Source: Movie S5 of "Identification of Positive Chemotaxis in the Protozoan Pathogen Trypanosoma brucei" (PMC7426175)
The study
The authors grow the procyclic (tsetse midgut stage) form of the parasite Trypanosoma brucei on semisolid agarose. There it shows social motility: cells gather in groups that move outward from the inoculation site as radial projections. They place a colony of E. coli on the same plate and study how parasite groups and single cells behave with bacteria nearby.

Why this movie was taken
Whole-plate time-lapses do not resolve single cells, so this is a close view of the tip of one projection at the time it meets an E. coli colony. Parasites are strain 29-13; bacteria are DH5α. Single unlabelled greyscale panel, transmitted light, no fluorescent marker, ×20 objective. The caption says live video, recorded and played at 30 frames per second. However, only about one frame in five of this file is distinct, so the true frame interval is uncertain. No clock or scale bar; the caption does not say which area is which.

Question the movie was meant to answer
What do individual parasites at the projection tip, and the bacterial colony, do around the time the two meet?

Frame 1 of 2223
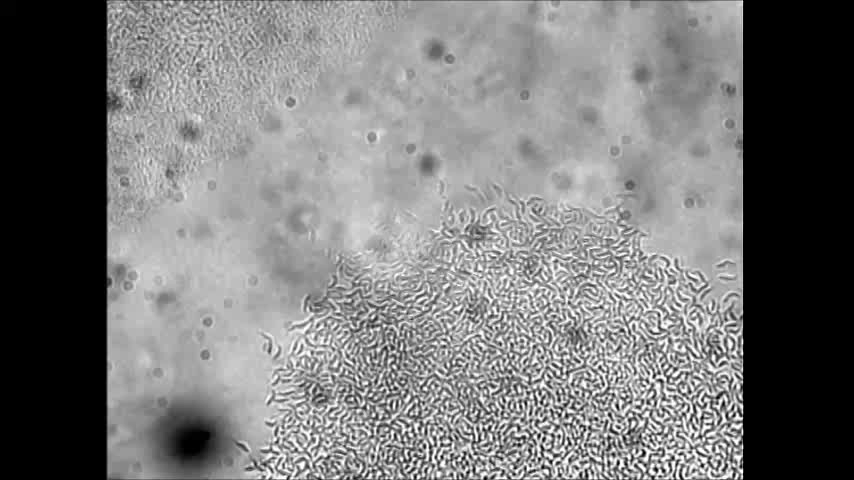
Procyclic trypanosomes are packed at the tip of a projection, with a strip of nearly cell-free agarose still separating them from what is probably the *E. coli* colony. I assign the lower mass to the parasites because its cells are long, slender and sinuous, and some stick out singly from the ragged margin. The much finer grain of the opposite mass, in the upper corner, fits rods a few micrometres long, against roughly 20 µm for a trypanosome.

Each parasite swims with a single flagellum attached along its body, whose beat usually starts at the tip and pulls the cell forward, flagellum first. On a moist surface, cells confined in a thin fluid film advance collectively. In other work, this social motility depends on cAMP signalling in the flagellum, and projections avoid one another, partly through pH gradients that the parasites create. A bacterial colony could likewise alter the surroundings through secreted or consumed molecules, so the film tests how individual cells behave near it and whether contact changes either population.

At present the parasites are crowded behind the front and looser at its edge, where they point in varied directions. The two masses have not visibly met, and one still cannot show speed or directional bias.

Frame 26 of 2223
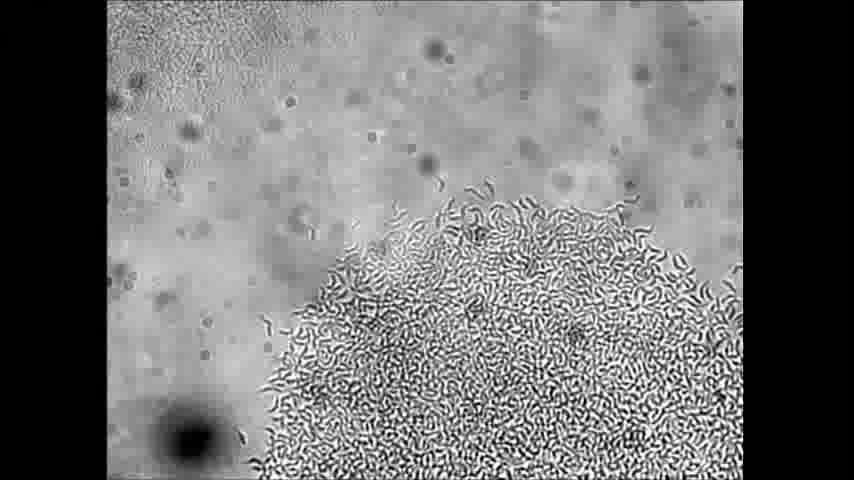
The parasites are actively moving, but so far this motion reshuffles cells within the group more than it carries the group forward. Individuals at the margin change their bends and orientations, and the pair lying just off the right flank no longer sits there as it did, while the overall front stays almost in place. If playback is real time, this spans less than a second. That fits flagellar beating bending each cell, with crowded neighbours, and probably the edge of the fluid film, limiting how far it travels.

In the shallow notch facing the bacteria, a few slender parasites are now more distinct at or just beyond the edge. They may have swum outward or simply come into focus, so this is not yet evidence of attraction. The gap to the bacteria remains open. The colony's apparently fainter edge should not be read as bacterial retreat, because compression has smoothed its fine texture.

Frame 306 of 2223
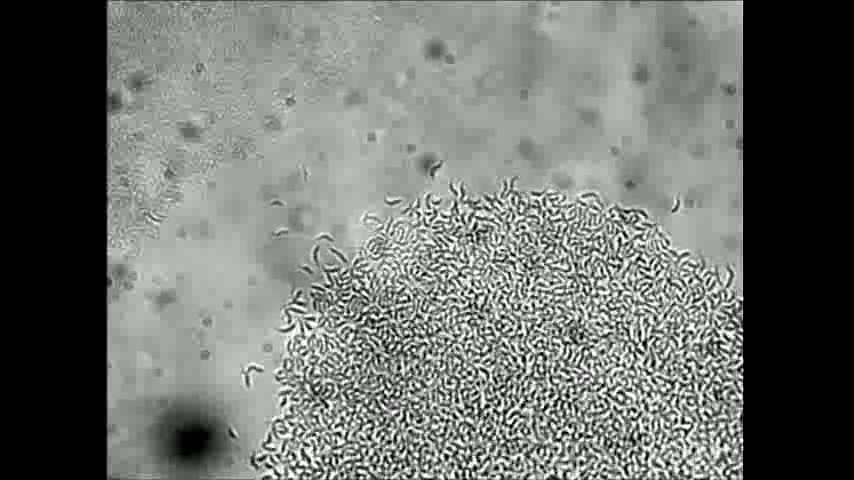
Individual parasites are now leaving the projection on the flank that faces the bacteria, while the main front stays almost where it was. One cell just off this flank appears to swim across the gap along a mostly consistent path, ending at the fine-grained edge of the colony. It covers roughly ten body lengths, about a body length per second if playback is real time, which is reasonable for flagellum-driven swimming. Several others now lie singly in the gap behind it, whereas cells off the top and right margins remain few and close to the group.

First contact is therefore probably made by a scout-like single cell rather than by the advancing group. The uneven exit supports attraction to something the bacteria release or deplete, more strongly than before. Random dispersal, or a fluid film joining the two populations, could still explain so few cells. The colony shows no clear response.

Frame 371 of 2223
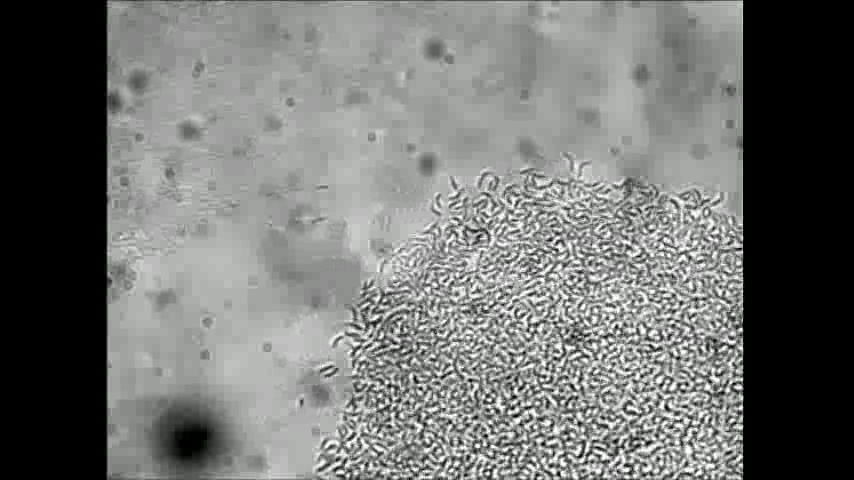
Two single parasites in the gap keep swimming toward the bacteria while the crowd behind them holds its place. Up to about frame 349 the front stays put, its marginal cells beating and reorienting, and in that time each gap cell gains roughly a body length on the group. At nearly one body length per second if playback is real time, they keep about the pace of the earlier crossing cell, so they are probably swimming freely on their own flagella rather than being pinned by a thin fluid film.

Then the whole mass, the stragglers on its flank and the gap cells all shift the same way within about 20 frames, while specks that probably lie on the optics stay put. Such a shared jump fits the plate being moved, not thousands of independently beating cells reversing together, so it says nothing about repulsion. The smeared colony edge likewise reports no bacterial response.

No new wave of cells leaves the group. Further scouts heading for the colony modestly favour attraction, although cells that leave this flank have open agarose only in that direction.

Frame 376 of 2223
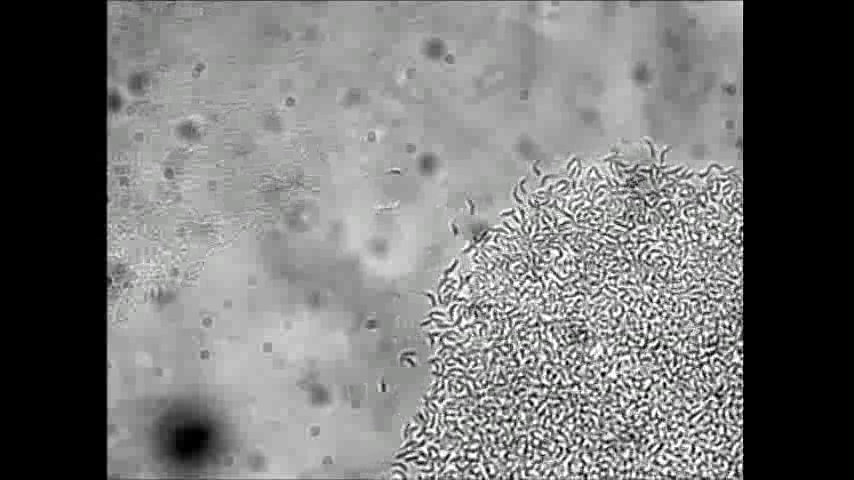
The parasites hold their positions relative to one another while the plate is again moved beneath the optics, so this interval shows neither retreat nor repulsion. The whole projection, the pair off its flank and the single cells in the gap travel together by about four body lengths, while the specks on the optics stay fixed. In real time that would be over twenty body lengths per second, far beyond the roughly one per second of the crossing cell. Even the two upright cells at the projection's top keep nearly the same shape and spacing, as expected if only a beat or so of the flagellum has passed.

The move brings more of the probable *E. coli* colony into view, its fine-grained edge still separated from the main parasite front. The two cells in the notch facing it probably did not just leave: faint traces already lay at the matching place before the move. The evidence for attraction is unchanged.

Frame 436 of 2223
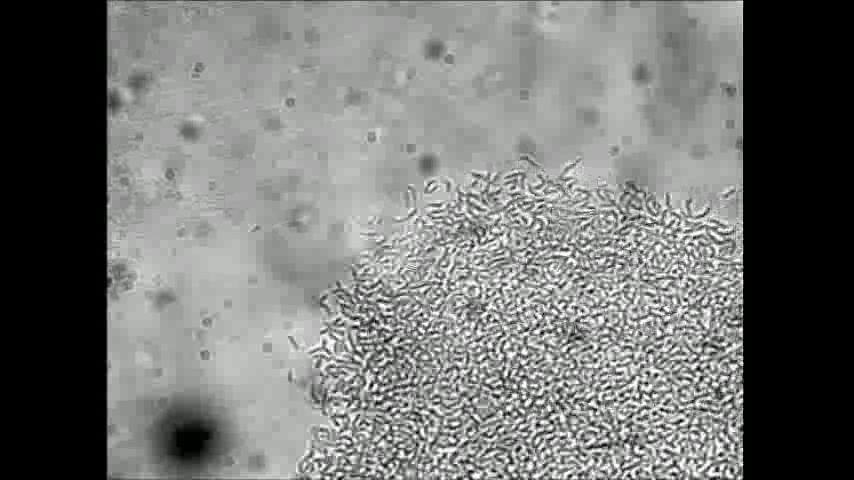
The projection does not advance on the bacteria, but the two scouts in the gap do. Between about frames 386 and 406, when the plate is nearly still, the front barely moves and marginal cells bend and turn, while each scout slips up to about half a body length toward the colony. The later large shift toward the colony carries the main front and its stragglers together past the fixed specks, so it is another plate movement, not a surge.

Relative motion is more informative. Measured against the group, each scout has gained between one and two body lengths on the colony by the end, at the steady pace of a freely swimming cell. The two upright cells at the projection's tip also separate by roughly a body length or more, yet both remain near the group. Neighbours, or surface tension at the fluid film's edge, may hold them there.

For a while, fine grain resolves across the probable *E. coli* colony, showing an extensive sheet with a parasite-poor gap still before it. Its fading at the end coincides with plate motion and compression, so it does not show bacterial loss. The scouts' continued approach favours attraction slightly, but they are only two cells.

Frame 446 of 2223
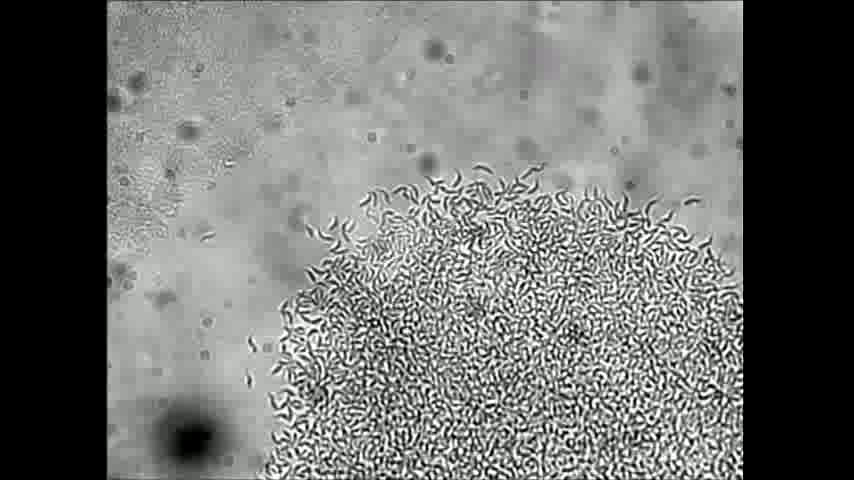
One of the two scouts now reaches the bacteria, while the projection itself does not advance. The front, its stragglers and the pair off the flank first shift together past the fixed specks, as another plate movement carries them toward the colony side. Once that slows, they hold nearly the same spacing and marginal cells keep bending and turning. The slender cells in the notch match blurred traces that were already there, so they have not just left the group.

As the plate settles, the fine-grained sheet of probable *E. coli* reappears, supporting the earlier view that its fading was not bacterial loss. A parasite now lies at its edge, just where the upper scout's steady path was leading, so it is probably that cell, although smear hides part of its last approach. The other scout is still in the gap. The arrival makes a second single cell to reach the colony ahead of the group, which favours attraction a little. The new arrival turns and is probably still beating its flagellum rather than being immobilised. The bacteria show no visible response around it.

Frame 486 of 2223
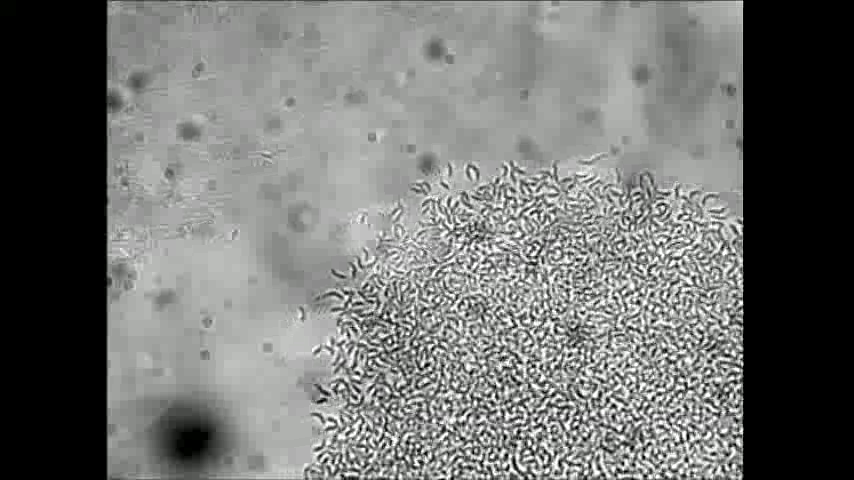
The parasites at the margin are still bending and turning in place, and the projection does not advance on the bacteria. Until about frame 466 the front stays nearly still while its marginal cells change curvature and orientation, as expected if each flagellum is beating but neighbours or the fluid film's edge limit travel. The front, its notch cells and its stragglers then move away from the colony side together, past the fixed specks. This is another plate movement, not a retreat. Paired or looped outlines at the margin are probably two beat positions blended into one frame, rather than dividing cells.

Measured against the group, the lower cell of the pair off the flank closes on the margin by roughly a body length and seems to rejoin it, while its partner stays just outside. If so, leaving the group is reversible and does not commit a cell to crossing toward the bacteria. The scout still in the gap does the opposite: it gains about a body length more on the colony, much as before. Single cells therefore differ in what they do next, and one steady swimmer is weak evidence for attraction. The bacteria show no visible response.

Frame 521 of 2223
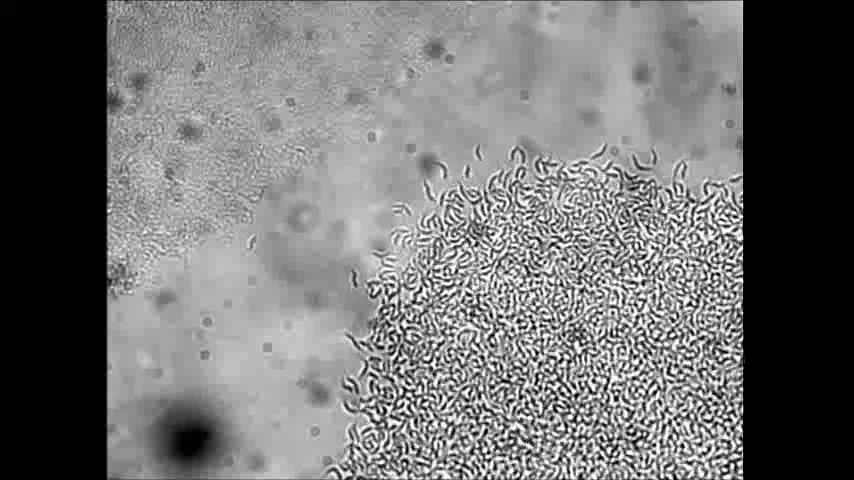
Individual parasites are repositioning around the margin while the projection as a whole gains no ground on the bacteria. One more plate shift carries everything past the fixed specks by about frame 492; after that the main flank nearly holds its place, so relative motion can be read. The cell just outside the flank then travels roughly a body length or more along the margin toward the notch, while the lone cell in the gap drifts by about half a body length the other way. Opposite directions rule out plate drift, so each is probably propelled by its own flagellum. Both move along the populations' borders rather than straight toward the bacteria, which does not favour strong attraction.

A few cells at the projection's top also push out slightly but stay near their neighbours. The colony's fine grain resolves again, so its last fading was optical. Its edge neither advances nor thins, and a slender outline there is probably the parasite seen earlier, still in place.

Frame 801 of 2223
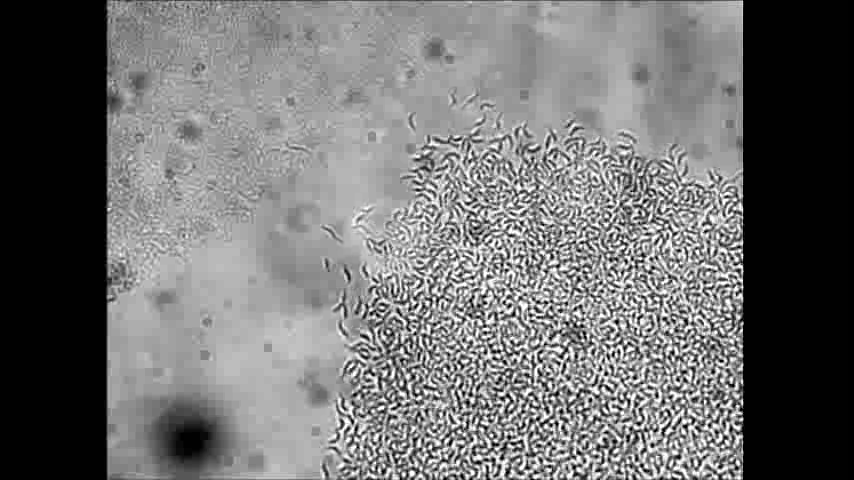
The projection now advances, most strongly at the shoulder nearest the bacteria. The colony's edge keeps its position, so the plate is still and the movement is real. The shoulder gains two to three body lengths, gradually, the rest of the tip's front between one and two, and both the facing flank and the far margin only about one or less. More cells also emerge singly ahead of the shoulder and notch.

Single cells are far faster than the group. The lone parasite in the gap travels about eight body lengths, roughly one per second in real time, along the colony's lower border. Another swims out from beside the notch, loiters in the gap, then turns and ends within the colony edge as a slender outline among the bacteria.

The bulge at the shoulder favours attraction somewhat, perhaps to a bacterial product or chemical gradient. But the tip also grows outward away from the colony, so the projection's existing course explains part of the advance, and fluid wetting the gap could add to it. The border-following swimmer argues against a simple straight run inward. The bacteria show no visible response.

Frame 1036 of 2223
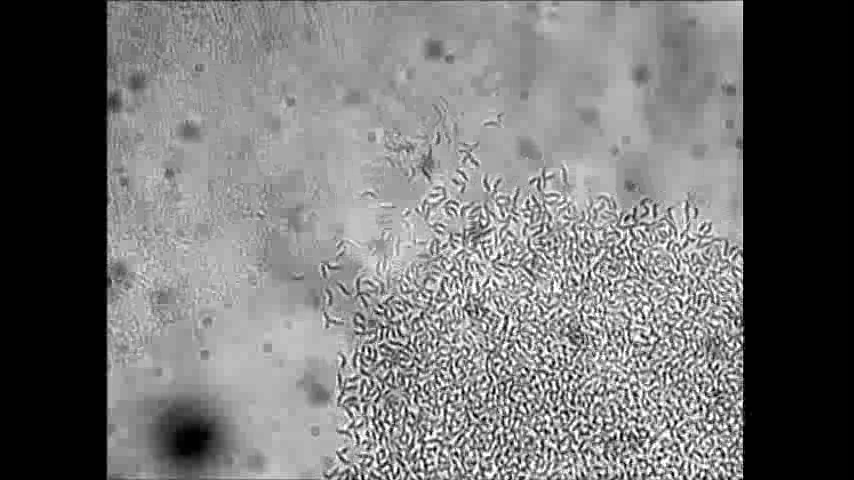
Parasites are now leaving the projection one after another, mainly from the shoulder nearest the bacteria, so what began as rare scouts is becoming a loose stream. While the plate is nearly still, only a few cells first lie beyond the shoulder. Their number then builds to a dozen or more, some close to the probable colony edge, while the far margin and lower flank release few. The packed front gains little.

The exiting cells lie at varied angles, so the group is probably loosening locally into individually swimming cells. A bacterial attractant could draw them out, and this sustained, one-sided exit supports attraction more strongly. A fluid film bridging the gap could also free them there.

Finally the parasites and bacteria shift together past the fixed specks, so the front's apparent fall is plate movement, not retreat. Some of the notch's apparent emptiness was also optical, because a pale patch stays fixed as cells pass beneath it. The bacteria show no clear response.

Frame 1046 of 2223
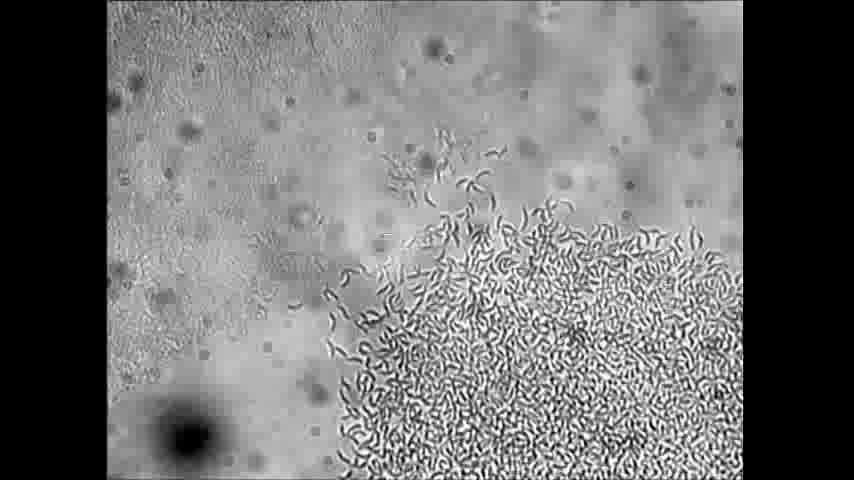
The parasites that left the shoulder stay spread out between the projection and the bacteria, neither swimming on as a group nor falling back. The loose stream, packed front, flank stragglers and lone cell near the colony border all shift together by about one and a half body lengths past the fixed specks. The same plate movement is therefore still carrying them, and the front's further apparent fall is not repulsion.

Allowing for that shift, the cells mostly change curvature and angle while nearly keeping their spacing, as expected if flagella keep beating through roughly a third of a second (in real time). A close group just beyond the shoulder lags the shared shift by less than half a body length, perhaps by swimming toward the bacteria, but that is too little to count as directed movement. The curved cell now distinct behind the stream was probably already there, hidden by a speck.

The colony's fine grain resolves more fully, with no visible bacterial response. Attraction gains no new support.

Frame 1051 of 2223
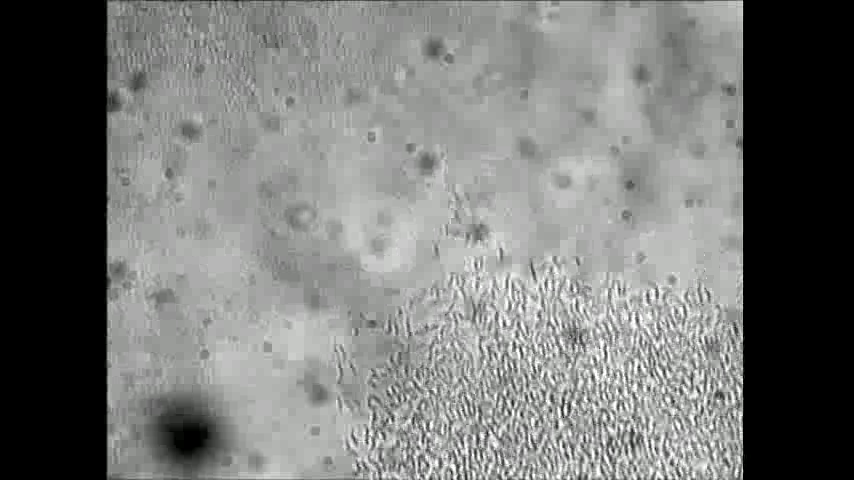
The parasites have not snapped into alignment or retreated. The plate is moving again, faster than before, and the cells smear along its path, so the mass looks combed into parallel streaks and bodies lying across that path fade. A real switch to collective alignment would need thousands of independently beating cells to turn together within about a sixth of a second in real time, through a crowd that has reoriented piecemeal throughout.

The packed front, the curved cell beyond the shoulder and the flank stragglers all shift away from the bacteria by roughly three body lengths, keeping their spacing while the optical specks stay fixed. That is far faster than these cells swim.

The stream beyond the shoulder looks thinner, and the lone cell near the colony border cannot be found, but smear and compression probably erased them rather than the cells rejoining the group. The colony's weaker grain likewise reports no bacterial loss, and attraction is untested here.

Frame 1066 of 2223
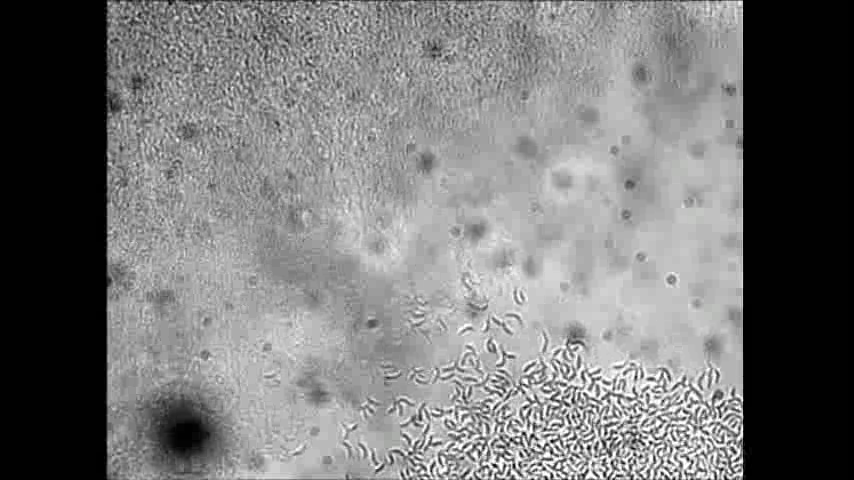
The parasites that had left the shoulder are still spread between the projection and the bacteria, each at its own angle and curvature. The streaks in the last frame were therefore plate-motion smear, not collective alignment. Within two frames the crowd again points in every direction, and the stream and flank cells are distinct.

The front, stream and stragglers together shift more than four further body lengths away from the colony side, past the fixed specks. Where the bacterial grain can be followed it moves by the same amount as the parasites, and the shift nearly stops by about frame 1063, so this is the plate settling, not retreat. The stream largely keeps its spacing, and an upright cell at the margin changes from nearly straight to curved, as expected if its flagellum is beating. Faint outlines off the lower flank match traces present before the plate settled, so they are not new departures.

The colony's fine grain returns over a broad sheet, which rules out bacterial loss. No parasite can be followed crossing to it here, so attraction gains no support.

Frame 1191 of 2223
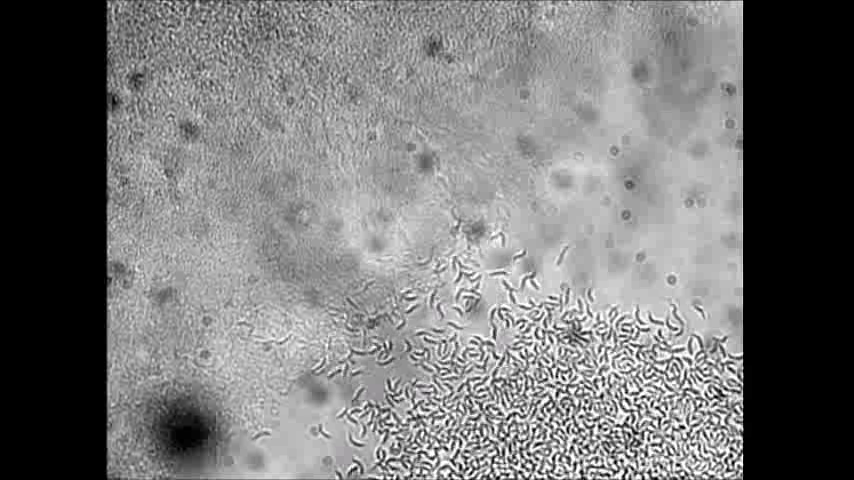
The parasites are now closing the gap to the bacteria as a crowd, no longer only as scouts. Cells fill much of the open space between the shoulder and the loose stream, and several faint, slender outlines lie at or within the edge of the fine-grained sheet, so contact probably now involves many individuals. They bend and change neighbours as they go, which fits each swimming with its own flagellum.

Much of the front's apparent gain is not swimming. The bacterial grain itself moves the same way by more than two body lengths, mostly in the second half of the interval, so the plate is drifting. Relative to the bacteria, the far margin gains nothing and its neighbour about half a body length. The part nearest the bacteria gains about two, as the stream thickens into crowd.

That one-sided thickening is the firmer evidence. It favours attraction without excluding crowd pressure or a spreading fluid film. The bacteria show no clear retreat or thinning of their own, and the parasites do not visibly turn back on reaching them.

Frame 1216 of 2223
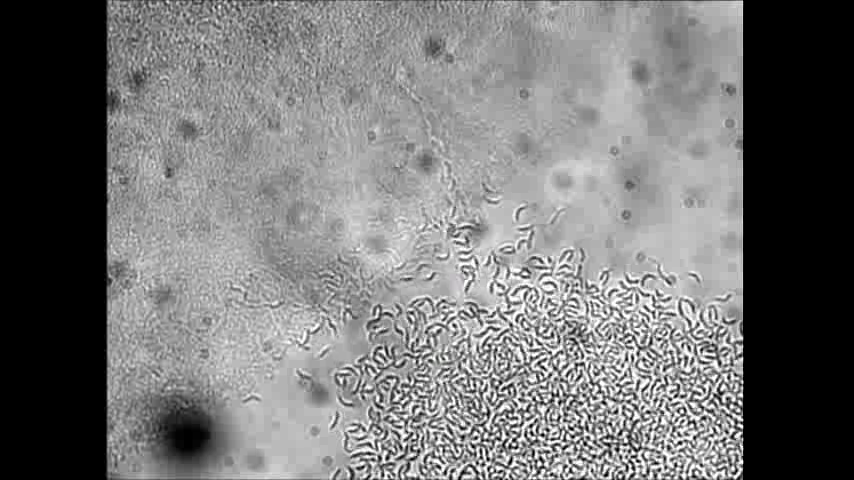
The parasites are still filling the notch and reaching among the bacteria beside it, while the front's surge is plate movement. Around frames 1199 to 1208 the bacterial grain, the packed margin and the lone cells ahead of it all jump together by nearly two body lengths past the fixed specks. Relative to the bacteria, the packed front gains nothing measurable.

Against that background, cells move into the notch facing the bacteria, probably by swimming in from the crowd behind. Beside it, several slender outlines lie a few body lengths inside the fine-grained sheet, pointing in different directions, as expected of parasites entering individually.

A thin beaded line from the stream along the colony's border is now distinct and could be taken for parasites entering in single file. It has kept its place and shape against the bacteria since about frame 1161, whereas nearby parasites change beyond recognition within about half a second. It is therefore more likely the rim of the bacterial layer or of its fluid film than a moving column. The colony shows no clear retreat or thinning.

